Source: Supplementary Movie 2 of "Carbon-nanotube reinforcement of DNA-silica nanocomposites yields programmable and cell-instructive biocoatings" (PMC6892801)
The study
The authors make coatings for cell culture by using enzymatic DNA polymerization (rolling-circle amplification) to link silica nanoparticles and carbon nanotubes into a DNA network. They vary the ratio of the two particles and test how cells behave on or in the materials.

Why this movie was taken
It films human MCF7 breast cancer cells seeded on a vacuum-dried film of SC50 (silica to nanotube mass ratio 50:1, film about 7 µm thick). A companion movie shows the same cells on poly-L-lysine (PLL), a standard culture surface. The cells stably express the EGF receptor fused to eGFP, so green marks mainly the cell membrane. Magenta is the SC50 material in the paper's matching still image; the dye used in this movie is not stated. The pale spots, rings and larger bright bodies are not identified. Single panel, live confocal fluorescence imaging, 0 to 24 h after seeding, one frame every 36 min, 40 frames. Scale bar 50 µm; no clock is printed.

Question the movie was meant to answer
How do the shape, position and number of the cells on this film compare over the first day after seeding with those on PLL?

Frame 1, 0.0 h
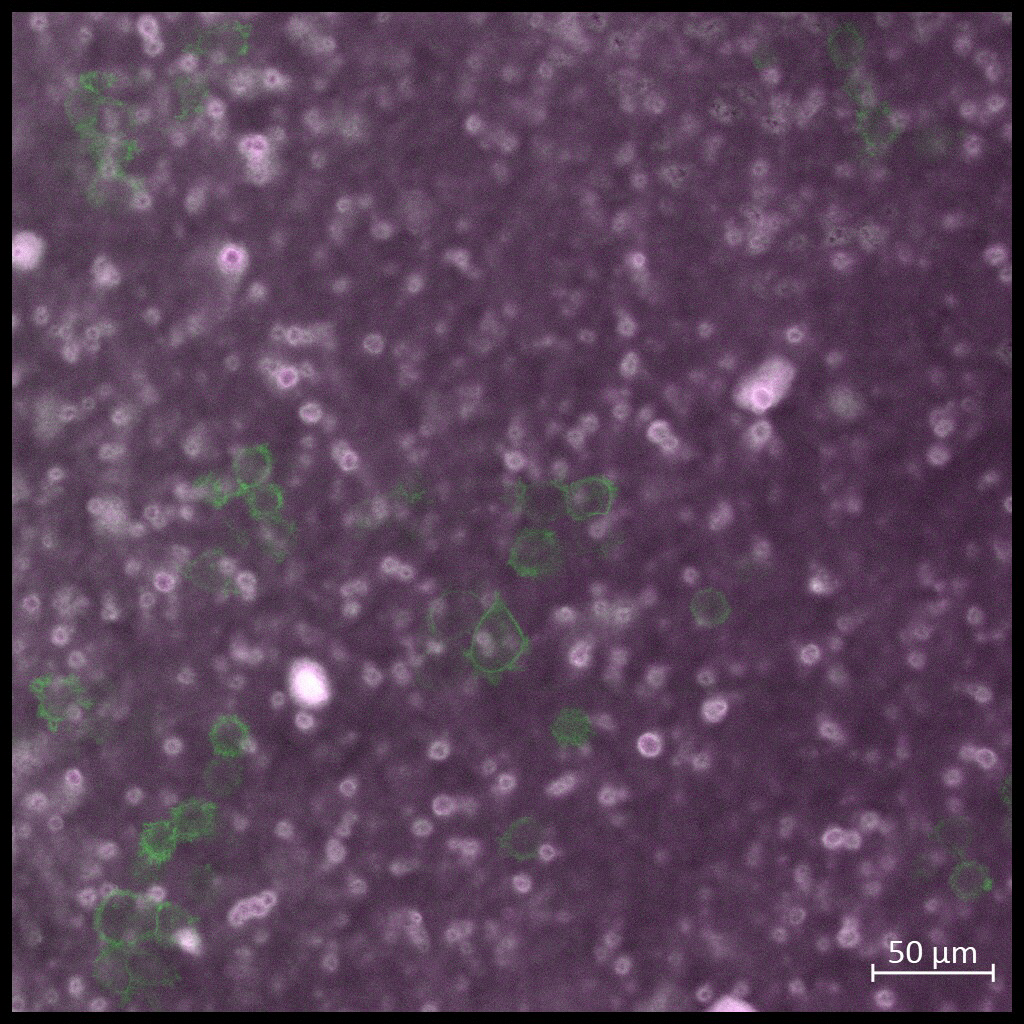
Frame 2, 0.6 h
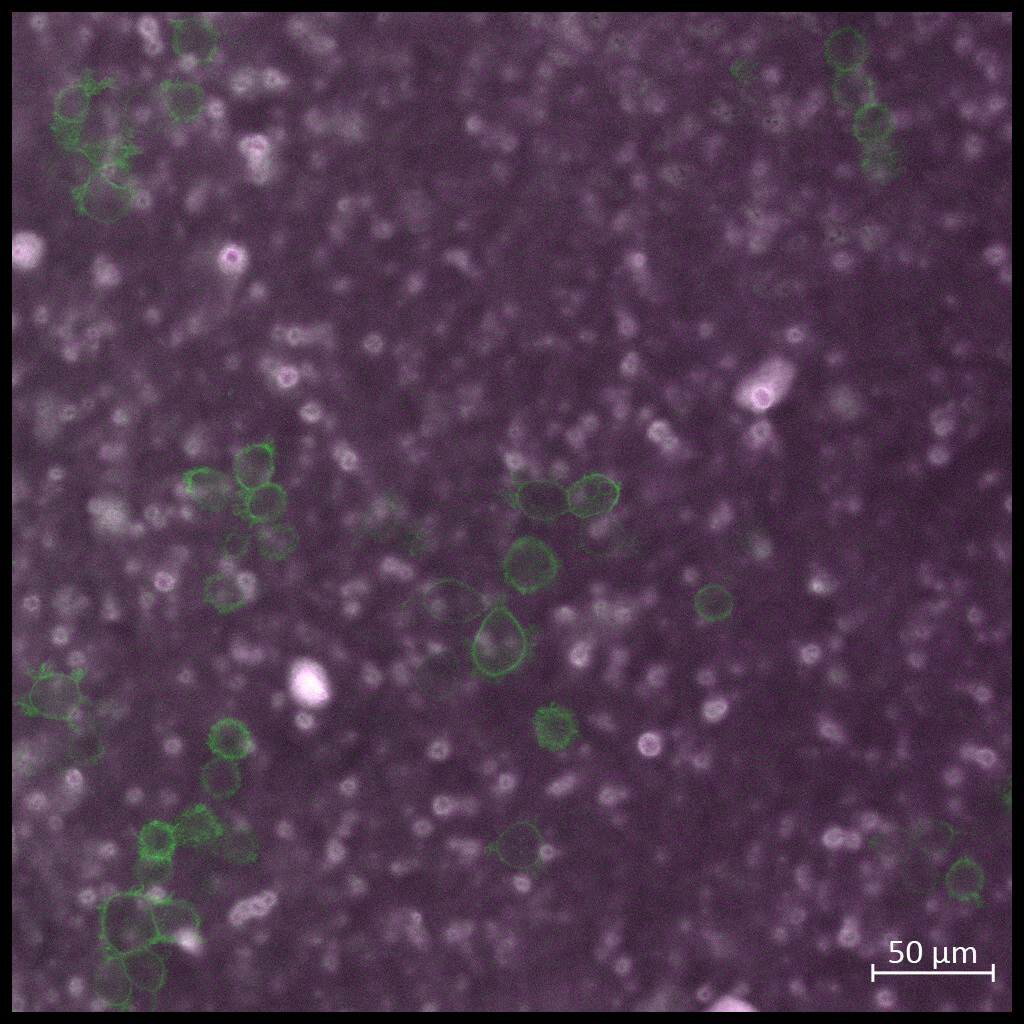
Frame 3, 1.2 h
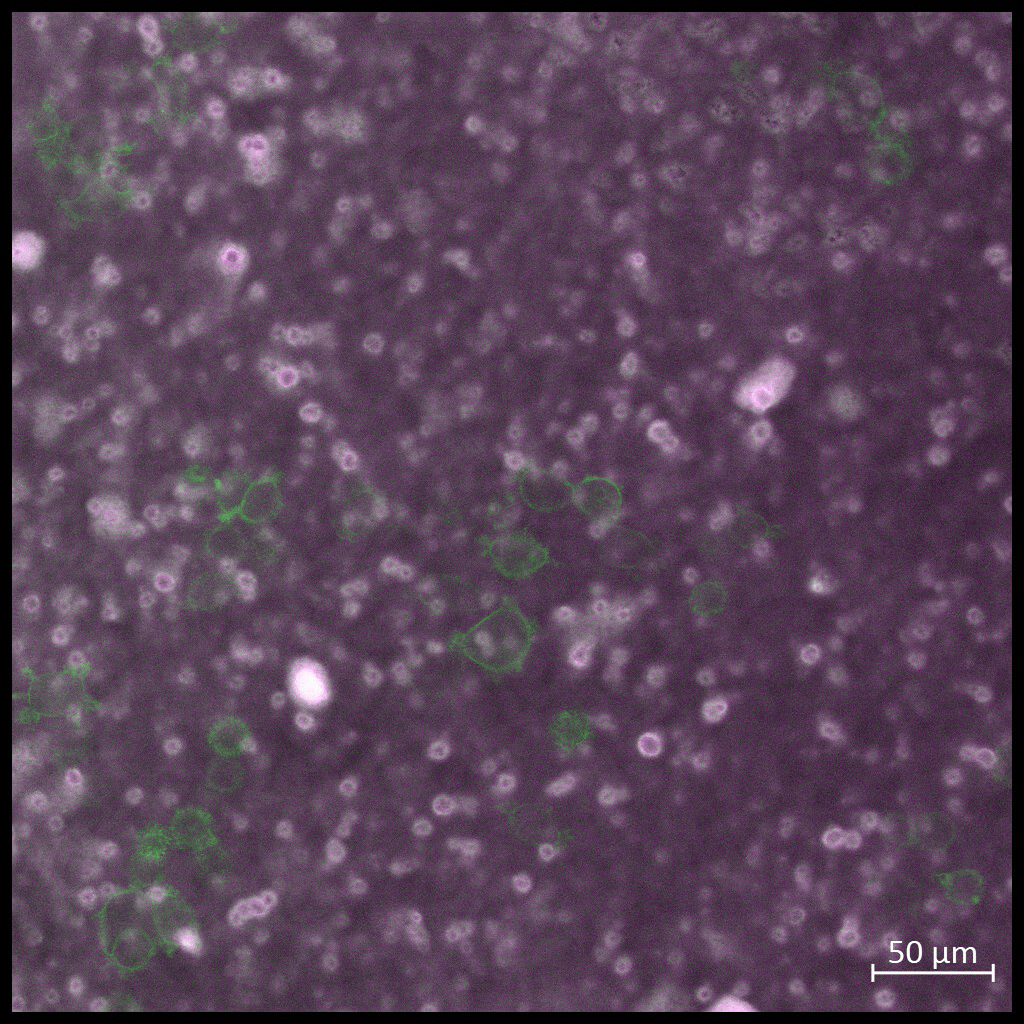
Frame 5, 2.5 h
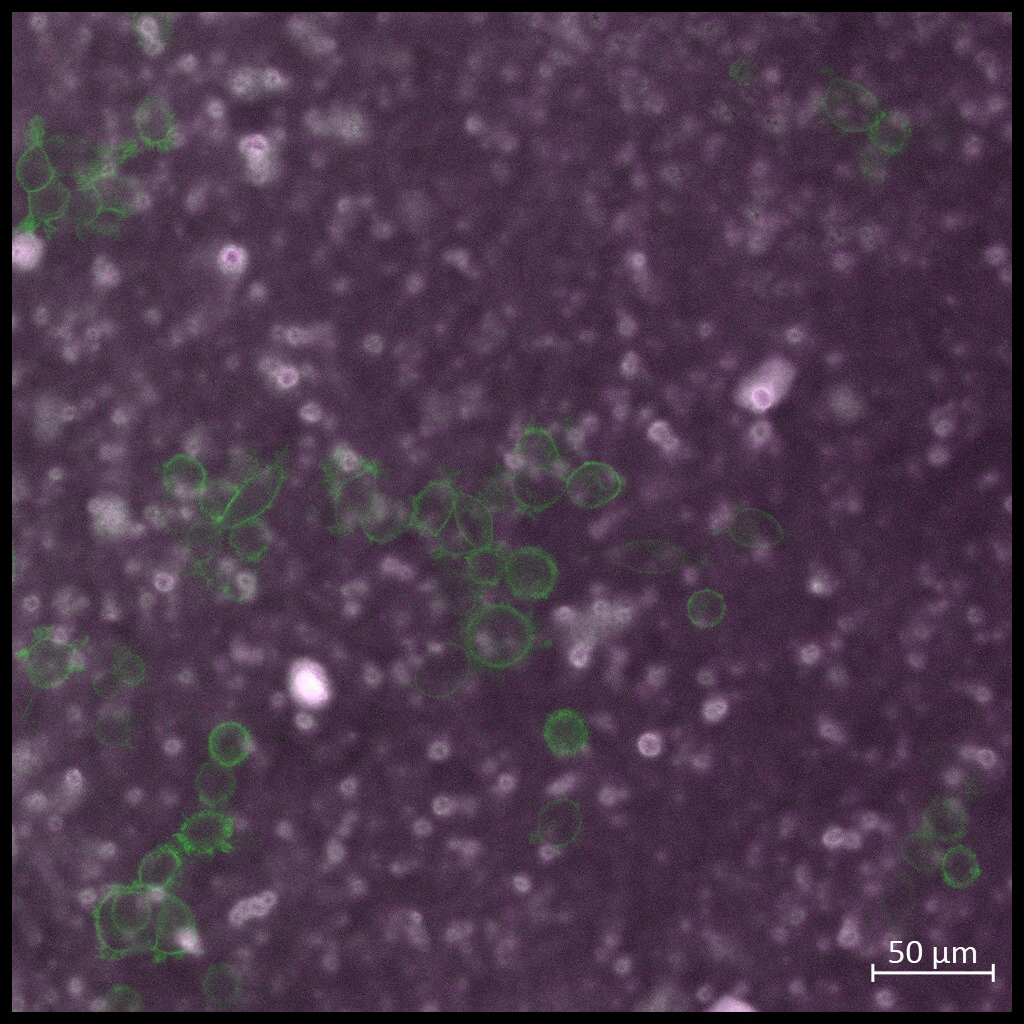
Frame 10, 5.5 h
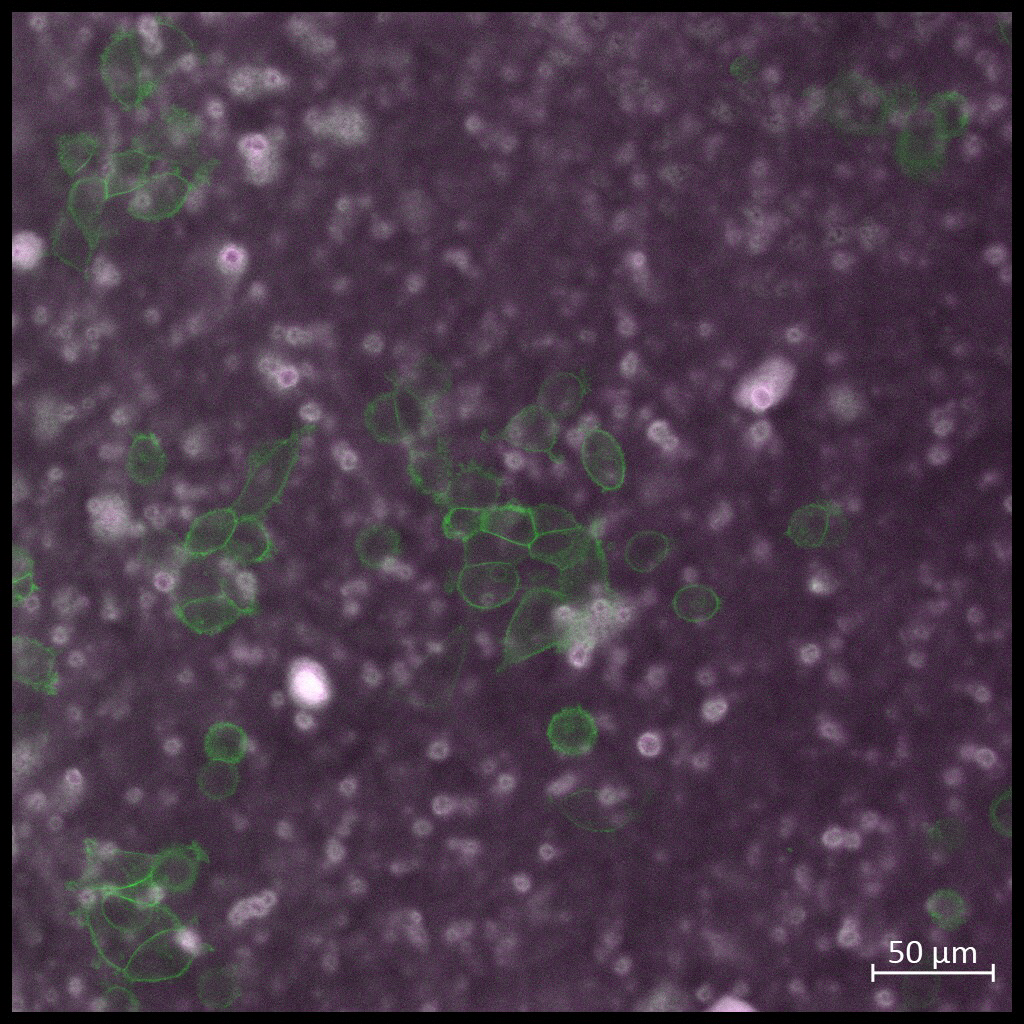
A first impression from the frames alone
Two kinds of unspread cell: parked for a day, or mobile while compact. In the frames, the round pair and the lone round cell keep almost the same place against fixed film spots for 24 h and never flatten. Other compact cells travel 25-75 µm. When a neighbour pulls on the upper pair member at 20.9-21.5 h, it deforms but the pair stays put. This suggests the parked cells are anchored without spreading, so a round shape alone does not mean weak attachment. The cause is inference: a small adhesive patch, seating in a film pit, or low contractile activity.

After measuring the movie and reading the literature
Some round cells park; at least one switches
On this film three breast cancer cells stayed round and almost still for a day while three other compact cells wandered 45-110 µm, but one of the eight cells followed by eye probably switched from sitting to moving and back, and the control surface also has round near-still cells, so two separate kinds of cell are not shown.

The decisive tests for 'two kinds of cell' are missing or came out against it. Most film cells change shape and could not be followed: of 31 rings in frame 2, four gave full-length tracks. In the unselected film tracks, one group of displacements fits as well as two. A two-group fit appeared only in eight cells chosen by eye.

What the reader saw is largely there. The film does not shift by more than 0.1 px. The pair and the lone cell end 3-5 µm from where they began and stay circular for 24 h; three other compact cells have spans of 45, 55 and 111 µm. The tug is one event: the upper cell is drawn out, its centre moves 3 µm and mostly returns, and its partner barely moves.

The remaining two of the eight do not fit fixed kinds. A small cell right of centre sits for the first 7 h, moves about 30 µm with a bright cap, then parks for roughly the last third of the movie. At its one 20 µm step it is the only ring within reach, so identity is probable. A cell at lower right drifts, then parks. Even the lone parked cell made 6-7 µm steps in its first hours. Against switching as a general rule, the pair never switch, and the three movers were not seen to park while followed. The movers alternate between round, oval and elongated, so a round snapshot of a mover is a phase.

On PLL, 7 of 20 near-full-length tracks are as still as the trio, and 5 of 47 change from slow to fast or back. Parking and switching are therefore not special to the film. The paper's wash assay finds that PLL retains the fewest cells, so being round and still does not prove firm attachment. It does not show that the trio are weakly attached either. Why they park is untested: spot signal at their sites is ordinary, while pits, adhesive patches, contractility and viability could not be measured.

I favour states within one varied population at about 60%. The paper says cells on SC50 are more agile and shows round cells among flat ones, but it does not track single cells. Stuck round cells beside compact movers are already described for MDA-MB-231 in collagen. What is left is a small new example, with one probable switching cell.

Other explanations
Probabilities are for each claim separately; some can hold together.
1. Fixed kinds of cell (about 20%). For: the pair and, after 3 h, the lone cell hardly move for the rest of 24 h; M, D and U never fell below a 6-step mean of 4.5 µm, though they were followed only 15-17 h. Against: S and R, and no two-group preference in unselected tracks.
2. Parked means firmly anchored (about 20%). For: one tug with rebound. Against: force unknown; the neighbour letting go, the pair junction or cortical tension could give the rebound. PLL cells are also round and slow, yet PLL keeps the fewest cells after washing (about 48% against about 60% on SC50, read by eye from Fig. 4e). That is a population assay, so it shows stillness does not prove strong attachment; it does not show the trio are weakly attached.
3. Film pit or bright-spot seat (about 10%). Trio sites have ordinary or low spot signal (37th, 4th, 27th percentile). S (83rd) and U (96th) end near bright features: n too small. Height was not measurable.
4. Parked cells dead or dying (about 5% for all three). Against: bright membrane, no blebbing, late protrusion of the lower cell. Not excluded without a dye.
5. Mobile compact cells carried by medium. Common flow not supported: pairwise step correlations -0.45 to +0.24, and polar protrusions are seen. Independent loose wobbling is not excluded for the largest jumps.

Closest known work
Nearest opened: PMC6853323, MDA-MB-231 cells in collagen gels, sorted into round, pseudopodial, adherent and amoeboid phenotypes; cells in soft-fibre gels seem stuck at their initial position and amoeboid cells go farthest. Same: round still cells and compact movers. Differs: 3D collagen, another line. Left as new: the same mixture for MCF7 on this dried film, and one probable switching cell.
PMC6369430 (opened): plated cells first adhere as near-spheres and start spreading at different times; in starved medium a large fraction never engage. Differs: fibroblasts and endothelial cells, no motility.
PMC7564475 (opened): MDA-MB-231 may elongate in migration and round in division, senescence or apoptosis; methods paper.
PMC10110959 (abstract only): dendritic cells change between slow and fast modes. PMC4328143 (abstract only): stochastic switch to fast amoeboid motility in zebrafish progenitors.
PMC6892801 (opened): source paper.

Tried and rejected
Bimodality on the film: favoured for hand-picked cells, not for unselected tracks, so withdrawn as evidence. PLL windows prefer one component (131.5 vs 145.9; a check: 318.8 vs 331.9). Automatic film tracking: 10 tracks of 18 or more frames against 47 on PLL; thresholds differed between movies (9 and 7), so counts are not directly comparable and long tracks favour slow cells. Bright spots as parking sites: not supported for the trio. Common flow: not supported. Focus drift as cause of growth in section: untested, because the sharpness measure was confounded by falling brightness. Searches for round/motile MCF7 states on soft films: no direct match.

